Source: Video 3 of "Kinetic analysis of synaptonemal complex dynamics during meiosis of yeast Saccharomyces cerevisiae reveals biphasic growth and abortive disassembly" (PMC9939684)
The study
The authors image living Saccharomyces cerevisiae cells in meiosis to follow the SC, the protein structure that forms between paired homologous chromosomes. They use a zip3Δ mutant, in which fewer chromosomes synapse, so that single SCs can be followed.

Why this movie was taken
To look at chromosome behaviour during meiotic prophase in zip3Δ, for comparison with published wild-type descriptions. One nucleus is shown as a 2D projection. The only marker is Zip1-GFP, a central SC protein: bright yellow is Zip1-GFP on synapsed chromosome, the dim signal is diffuse Zip1-GFP in the nucleus, and blue appears to be an inverted background overlay that shows the nuclear boundary. The interval is stated as 200 ms. The printed numbers (0/2/0 to 0/2/898) look like a frame counter, not a clock; many frames are duplicates. No scale bar.

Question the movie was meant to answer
Does the Zip1-GFP-labelled chromosome, or the nuclear outline, change in position or shape over time, and if so how?

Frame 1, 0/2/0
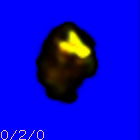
In this meiotic yeast nucleus, Zip1 has assembled along paired homologues, and the synapsed stretch lies against one side of the nucleus as a V. Its two arms meet close to the lateral nuclear edge; one free end points toward the nearest pole and the other toward the interior. This is probably one SC folded back on itself, though two SCs overlapping in projection, or a Zip1 polycomplex (an aggregate off the chromosomes, common when synapsis is impaired), could look similar.

Zip1 forms the transverse filaments that zip homologous axes together. Zip3, a SUMO ligase at recombination sites, promotes SC initiation, so its loss leaves few synapsed chromosomes; the faint Zip1 elsewhere is probably the unassembled pool. In wild-type prophase, telomeres are tethered through Ndj1, Mps3 and Csm4 to cytoplasmic actin cables, which drag chromosomes along and sometimes deform the envelope. The movie tests whether a lone SC still moves and bends, and whether the nucleus changes shape with it.

The nucleus is already far from round, with an indentation and a narrower lobe opposite the SC. That could reflect cytoskeletal pulling, a pressing vacuole, or a nucleolus poor in Zip1, since the boundary is inferred from diffuse Zip1. One frame cannot reveal motion.

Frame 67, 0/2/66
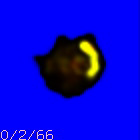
The SC is being bent and swung while staying mostly in the same half of the nucleus. The V opens into a hook, and one arm reaches far into the interior. The thread then collapses into a compact, kinked shape before unfolding into the shallow arc that now follows the nuclear edge. This continuous thread makes a single folded SC the best reading and weakens the two-SC and polycomplex alternatives. Its apparent shortening is probably tilt or overlap in projection, since Zip1 disassembly and regrowth this fast is unlikely.

Reversals between hook, compact fold and arc suggest intermittent pulls on a very flexible thread, probably from actin on telomere-linked ends. Telomeres and actin are unlabelled, so passive nuclear rolling could contribute, although in wild-type yeast whole-nucleus motion is small and explains little of telomere travel (PMC8656277).

The nuclear outline changes too: the earlier indentation disappears, reappears and is lost again, arguing against a fixed vacuole or nucleolus as its sole cause. The sharp point opposite the SC is present only at this moment, so noise in the dim Zip1 boundary could produce it and it is weak evidence for a pull there.

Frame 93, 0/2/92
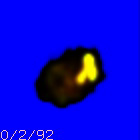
The SC is now bending in two directions at once and then folding in half, so it does not behave as a rod swung from one end. The shallow arc becomes an S as one end curls toward the nuclear edge. That bend tightens into a sharp kink over several frames, and then the thread reorganises quickly into a hairpin whose free ends later spread apart.

Opposite bends need force or restraint at more than one point, probably the two telomere-attached ends pulled separately while neighbouring chromatin holds the middle; buckling as the ends are pushed closer could also contribute. The hairpin resembles the opening V, further supporting one folded SC.

The pointed projection vanishes at once, and brief bulges appear elsewhere before the nucleus becomes elongated, with the SC toward one end. That larger, more lasting change is probably real deformation, although a rolling, non-spherical nucleus could look similar.

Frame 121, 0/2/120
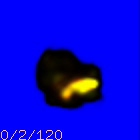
The SC completes a cycle of unfolding and refolding, driven mainly by its outer arm. The hairpin relaxes into an open crook, and the outer end then swings out toward the nuclear edge until a single bent, continuous thread spans about half the nucleus, supporting the view that the hairpin was one folded SC. The thread then doubles back with its short arm on the opposite side from before, and the arms close into the compact fold seen now.

The inner end shifts much less, so the two ends are moving unequally. Probably the outer end was pulled by actin through its telomere attachment while chromatin or a quieter attachment restrained the inner one. Rotation about the SC's long axis could also make the fold appear to switch sides. Recovery from tight folding suggests elastic bending rather than breakage.

The nucleus changes from an elongated to a two-lobed outline, with the SC reaching into the narrower lobe. A deep indentation has returned, consistent with shifting forces on the envelope, though nuclear rolling remains possible.

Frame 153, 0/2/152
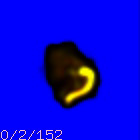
The SC goes through another open-fold-open cycle, and its bend direction reverses. It first stays folded or end-on as a short, thick rod, then opens abruptly into an arch, collapses again within a few recorded steps, and reopens as a hook curling the other way. If the same end can be followed through the collapse, the outer end swings across the SC while the other moves less until it reaches a nuclear pole. That supports unequal forces on the two ends, probably through telomere-linked actin, although rotation out of the plane could also produce the short rod and reversed bend.

As the SC collapses from the arch, the nucleus tapers to a point where the SC meets its edge, then rounds off almost at once. An outward pull on an SC end or a push from the folded thread could make such a point, but it is too brief to rule out noise in the dim boundary. The SC now curves along the nuclear margin, so confinement by the envelope may help shape its bend. Telomere positions remain unseen.

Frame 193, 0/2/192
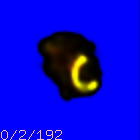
The SC has turned its bend around again, but this time most of the movement comes from the end that had reached the nuclear pole. If the ends can be followed, that end leaves the pole quickly as the hook becomes a tight U, rises through the interior, then sweeps toward the lateral edge. The other end slides more slowly along that edge and then stays there, leaving a C whose opening faces the margin. Neither end is therefore permanently anchored. Probably actin-driven pulls alternate between telomere attachments, although turning of the whole SC could contribute.

Zip1 dims briefly mid-arm, recovers, then dims near the lateral end. This shifting weakness fits tilt out of focus better than local disassembly, and the SC continues across it.

The nucleus develops a small knob at the pole the SC end had left, while a notch at the opposite end fills in. The knob contains no SC, so any pull there probably acts through other chromosomes or directly on the envelope.

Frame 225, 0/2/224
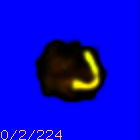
The SC has turned its bend inside out again: the C that opened toward the lateral edge straightens through a shallow S-like rod, and the SC now opens toward the interior with its middle pressed near the envelope. The end at the lateral edge first shifts into the nearest pole, stays there while the thread straightens, then swings quickly into the interior; the other end curls inward and later extends along the margin. This again fits separate, intermittent pulls on the two ends, probably through telomere-linked actin, with the envelope limiting the middle. An end that looks interior may still be attached to the envelope above or below the projection, and rolling could contribute.

While that end sits at the pole, the nucleus forms a notched, tapering lobe around it, then rounds up once the end swings away. This second SC-associated projection strengthens the case that force at a chromosome end deforms the envelope, although an already forming lobe could simply have admitted the SC.

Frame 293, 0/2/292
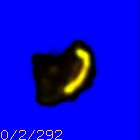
The SC opens out and then stays along one side of the nucleus, in a calmer phase than the earlier folding cycles. Its interior end swings quickly back to the margin, so the SC extends nearly from pole to pole. The opposite end then does most of the moving: it curls inward, straightens, and curls again. Later the first end moves inward too, leaving the present C.

The sharpest bend keeps returning near the same end while the longer arm stays fairly straight. That suggests force or restraint is concentrated there, probably a telomere-linked pull working against chromatin or the envelope. A locally flexible site is possible, but the long arm is curved again by the end.

The nucleus tends to reach farther along the line between the SC ends when the thread is extended, but its overall length does not rise and fall with the SC. Pulls on both ends may draw out the nearby envelope locally, or the SC may simply lie along whatever room the nucleus gives it. A deep notch now separates the SC-containing lobe from the far side, resembling the earlier indentations.

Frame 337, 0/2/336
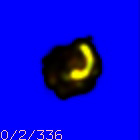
One end of the SC now swings while the other stays near its nuclear pole. The moving arm leaves the margin, crosses the interior until its tip nears the opposite lateral edge, making a U, then swings back and curls into the present J. This is consistent with a temporary pull on one telomere-linked end followed by release and elastic recoil, although a second pull could also return it. Zip1 dims briefly in the moving arm and then recovers, again more like tilt than disassembly.

For most of the interval the sharpest bend stays nearer the polar end, as before; only in the last steps does it move toward the moving end. A flexible site or a strong restraint near the polar end therefore remains possible, but it cannot account for every bend.

The SC-free half of the nucleus draws out into a narrow tail, giving the greatest nuclear length so far, then broadens, forks into two lobes and finally rounds up. The lobes last for several steps. Because the SC is strongly bent and away from the tail meanwhile, it is not what stretches the nucleus; forces there probably act through other chromosomes or directly on the envelope.

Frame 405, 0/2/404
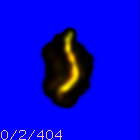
The SC holds a C-shape through most of this interval, then is quickly drawn out into a shallow S running nearly pole to pole. One end reaches into a narrow projection of the nucleus, which has become narrower and longer along the SC. This third SC-containing projection fits a pull on a telomere-linked end that moves the chromosome and deforms the envelope together, probably against restraint at the other end. A nucleus squeezed from outside could instead have forced the SC to straighten.

Before this, the SC shortens with intense Zip1 at both ends and a faint middle, then lengthens as Zip1 evens out. That fits ends tilted along the viewing axis, stacking Zip1 in projection, rather than assembly and loss. The present SC is longest, thinnest and dimmer; lying flatter explains much of this, though real stretching is possible.

Points also form briefly beside the SC's middle and on the SC-free side, so deformation does not require a visible SC end.

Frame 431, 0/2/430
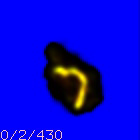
The SC recoils from its extended state, then buckles. It first straightens with one end still in the narrow nuclear projection. That end then withdraws and hooks sideways as the projection broadens away, supporting a shared pull on chromosome and envelope that was released; in wild-type yeast, telomere recoil and return of nuclear shape likewise go together (PMC8656277). The SC next becomes shorter, thicker and richer in Zip1, then lengthens again. Elastic recoil may contribute, but tilt and focus probably explain much of this.

A new knob forms beyond that end without the SC entering it. The SC briefly extends toward its base, then the end swings to the lateral margin while the lobe persists, so this SC end is unlikely to be holding the lobe out. Other chromosomes or direct force on the envelope are likelier.

In the last steps, the SC folds sharply and gains a second, opposite kink near the swinging end, consistent with inward compression against restraint. The swinging end travels several times farther around the periphery than the lobe does, so turning of the whole nucleus can explain only a small part of the movement.

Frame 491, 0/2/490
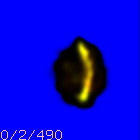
The SC has unfolded and swung around the nuclear interior, so both ends have changed place. The doubly kinked thread becomes a smooth hook, then opens into a shallow S as the end from the nuclear pole swings to a new, tapered tip. The nucleus next becomes compact and many-pointed while that end folds over. From there the SC turns largely as one bowed thread until it runs nearly pole to pole. If the ends are followed correctly, each ends more than a quarter turn from where it began, in the same direction around the periphery, consistent with telomeres sliding along the envelope under coordinated actin-driven forces.

The SC-free knob shifts only about 25 degrees while the SC ends travel over 100, so the SC moves relative to the nucleus and is not simply carried round with it. The knob later flattens, after which rolling is harder to exclude. It also outlasts the SC end's departure, again arguing against that end holding it out.

The leading end repeatedly occupies tapered or protruding envelope, including the present point, supporting local outward pulling.

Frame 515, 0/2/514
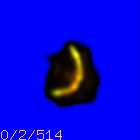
The SC first extends almost straight, then bends sharply as one end is carried away while the other stays near its pole. Early on the change is modest: the smooth bow becomes slightly kinked, then straightens until the thread looks long and thin and the nucleus tapers around both ends. The end opposite the persistent tip then swings quickly toward the previously SC-free side, turning the thread into a J. This fits roughly opposed pulls on both ends giving way to a sideways pull on one telomere-linked end, probably by actin, while the other remains restrained. A fixed end and a continuous thread make whole-nucleus rolling a poor sole explanation.

The envelope changes in step: as the end swings, the tapered pole is lost and the nucleus becomes shorter and broader, with the SC end near its new corner. Yet notches and a point also appear on the SC-free side before the swing, so other forces must also shape the envelope.

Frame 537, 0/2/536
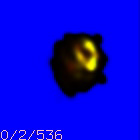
The SC folds from a J into a tight hairpin, so its ends now lie close together near one pole and the rest of the nucleus is SC-free. The end that swung across last time reverses and curls inward, making a rounded U while the other end stays near its pole. In the last few steps the U closes quickly as the curled arm comes up beside the stationary one. An elastic thread left alone would straighten, so this tight folding probably needs continuing force, perhaps telomere-linked pulls bringing the ends together along the envelope. Zip1 intensifies at the fold and one tip while the other tip fades, so tilt and overlap probably exaggerate the folding and shortening.

As the U closes, the whole nucleus begins to shift toward the pole where the SC ends gather, carrying the SC with it. A force on the nucleus as a whole could do this, though movement of the unseen cell cannot be excluded.

The nucleus briefly lengthens as the SC folds, then becomes broad. The small knobs on it now appear only at this moment, so they may be noise in the dim boundary rather than signs of force.

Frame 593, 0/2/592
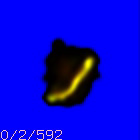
The SC stays folded at first, then opens out and ends up stretched across nearly the whole nucleus. The hairpin's arms close into a short, thick rod that holds for several steps, then separate into a U whose free arm swings outward while the other end stays near its pole. Recovery of the full thread shows that the shortening was overlap or tilt, not Zip1 loss. The hold suggests that force kept the fold closed; its release could let elasticity start the opening. Recoil alone explains less well why the moving end reaches a nuclear corner and then sweeps to the far pole, so a telomere-linked pull probably takes over.

While the SC is folded the nuclear outline is at its smallest, and the whole nucleus lies about a fifth of its length away from where it was before the fold; it returns as the SC opens. Pulling on the nucleus could do this, but cell or stage movement is not excluded.

The nucleus lengthens and tapers around the arriving end, consistent with a pull on chromosome and envelope together. Both ends then shift in the same direction around the periphery, so nuclear turning may contribute to this last phase. SC-free projections also form, first a broad horn and later a small knob that lasts, again pointing to forces independent of this SC.

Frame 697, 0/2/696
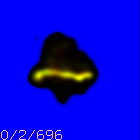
The SC now stays extended and rocks as a nearly straight thread, the longest such phase so far, with its ends at or near opposite nuclear edges. It tilts one way, swings back, then turns the first way again until it crosses the middle of the nucleus. Both ends shift in the same direction around the periphery and the thread's length barely changes, so they probably slide together along the envelope on telomere attachments. The SC-free lobe follows the rocking only loosely, so rigid nuclear rotation is a poor sole explanation, although some turning may contribute. Opposed pulls could keep the thread straight, but so could its own stiffness once strong bending forces ease.

A calm SC does not mean a calm nucleus: points and notches come and go on the SC-free side. Many are too brief to separate from noise, but the larger changes again suggest forces on other chromosomes or the envelope. Late on, one SC end moves outward into a tapered tip that widens into a lobe, consistent with a local pull. The SC then gains small bends near both ends, suggesting that bending forces are returning.

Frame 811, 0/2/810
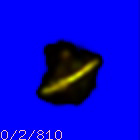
The SC keeps spanning the nucleus and rocking, but bending forces return only locally, and the interval ends with the thread drawn out straight. It tilts one way, levels, then kinks sharply near one end while the longer arm stays fairly straight, so force or restraint probably acts close to that telomere. The kink opens without becoming a hairpin. The SC then looks shorter, with Zip1 concentrated at the same end, before swinging and stretching abruptly from corner to corner, thin and dimmer. Total nuclear Zip1 stays the same through this change, so tilt or overlap explains the shortening better than Zip1 loss; opposed telomere-linked pulls could then have flattened and straightened it.

The nucleus tapers around both ends of the straightened SC, consistent with those pulls, though its own elongation could have aligned the thread. When the kinked end withdrew, a small envelope point remained beyond it for a moment, too briefly to say what held it. The SC-free lobe stays put through most of the rocking, then becomes blunter. A faint Zip1 spot there could be a small assembly or a concentration of unassembled Zip1.

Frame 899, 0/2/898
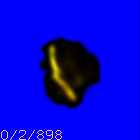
The SC turns as one flexible thread through roughly a quarter turn, without folding into a hairpin. The straight thread first bows as both ends stay near opposite tapered corners of the nucleus; both ends then move the same way around the periphery. One end enters a narrow projection that later broadens, while the other leaves its corner and reaches a pointed pole. This fits telomeres sliding along the envelope under actin-driven pulls. A point at that pole comes and goes at nearly the same place before the SC end arrives, so early rigid nuclear rotation is unlikely; later the SC-free side shifts with the SC, making rolling harder to exclude.

The thread then becomes wavy and finally kinks in its middle toward the nearby margin, probably from compression or restraint by chromatin. A tiny SC-free knob beside it appears only at the last moment and may be noise in the boundary.

The movie thus shows chromosome motion and nuclear deformation persisting in this zip3Δ nucleus, with the envelope often drawn out around the SC ends but also deforming far from them; it does not identify the motor.

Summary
In meiotic prophase, Zip1 zips paired homologues into an SC. From other work, telomeres tethered through the nuclear envelope are moved along cytoplasmic actin, with the myosin Myo2 as motor (PMC7781623). Here, in zip3Δ, one Zip1-labelled thread, most likely a single SC, moves throughout. Times are counter readings, not a reliable clock.

From 0/2/0 to about 0/2/224, the SC folds, opens and reverses its bend. It then opens along one side of the nucleus, swings one arm into a U near 0/2/310, holds a C, and is drawn out at 0/2/404 with one end in a narrow nuclear projection. It recoils, swings, folds into a hairpin by 0/2/536, and reopens by 0/2/592. Afterwards it stays extended, rocking and turning, and ends with a kink in its middle at 0/2/898. Its recovery after each fold shows that the thread survives strong bending.

The nuclear outline changes throughout. Where SC ends come near the edge it bulges outward more than beside the SC's middle, most clearly after 0/2/592, yet about half of the larger projections lie away from SC ends. Pulling on telomeres, resisted by chromatin and the envelope, probably explains much of this, but actin and telomeres are unlabelled.

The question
Yes: both the Zip1-labelled chromosome and the nuclear outline change position or shape repeatedly. The SC goes from a V (0/2/0) to a hook (0/2/152), an S spanning the nucleus (0/2/404), a hairpin (0/2/536) and a kinked, extended thread (0/2/898). The nucleus is indented at 0/2/0, longest near 0/2/300 while the SC is bent, drawn out along the SC at 0/2/404, and small and displaced by about a fifth of its length near 0/2/544, before returning.

The movie answers whether they change clearly, and how only partly. Projection mixes true bending with tilt and rolling, though the SC often travels much farther around the nucleus than SC-free lobes do. The boundary is inferred from dim Zip1, and over half of its small projections last a single image, so only lasting lobes are safe to read. Speeds cannot be trusted without a scale bar or reliable clock. One zip3Δ nucleus, with no wild type alongside, cannot show whether losing Zip3 alters motion.

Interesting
1. Lasting nuclear lobes form without a visible SC, such as the tail near 0/2/300 and the lobe from about 0/2/416 to 0/2/480. Unsynapsed chromosomes may transmit force, or the cytoskeleton may pull the envelope directly; in wild type, actin-driven protrusions form with or without a chromosome (PMC8656277). Confidence is moderate that these lobes are real, low on cause. Label the envelope, telomeres and actin, then compare ndj1Δ, csm4Δ and latrunculin-treated cells.

2. Tight folding is common before about 0/2/224, returns once around 0/2/536, and is absent after 0/2/592, when the SC is mostly extended and moves about a third less over five recorded images than early on. Forces may have eased or changed direction, the SC may have flattened or stiffened, or light may have harmed the cell. Total Zip1 signal falls by about 40% and the diffuse pool fades too, so bleaching probably explains the dimming, and early signal saturation exaggerates the thinning. Confidence is moderate for the shift in behaviour, low for its cause. Track SC ends in 3D across many nuclei, at lower light and with bleaching correction.

3. The SC bends sharply at changing sites and recovers, suggesting an elastic structure without one fixed hinge, although bends linger near one end around 0/2/320 and 0/2/760. Confidence is moderate, because tilt exaggerates folds. Measure 3D curvature along SCs whose two ends carry different labels, with and without actin depolymerisation.

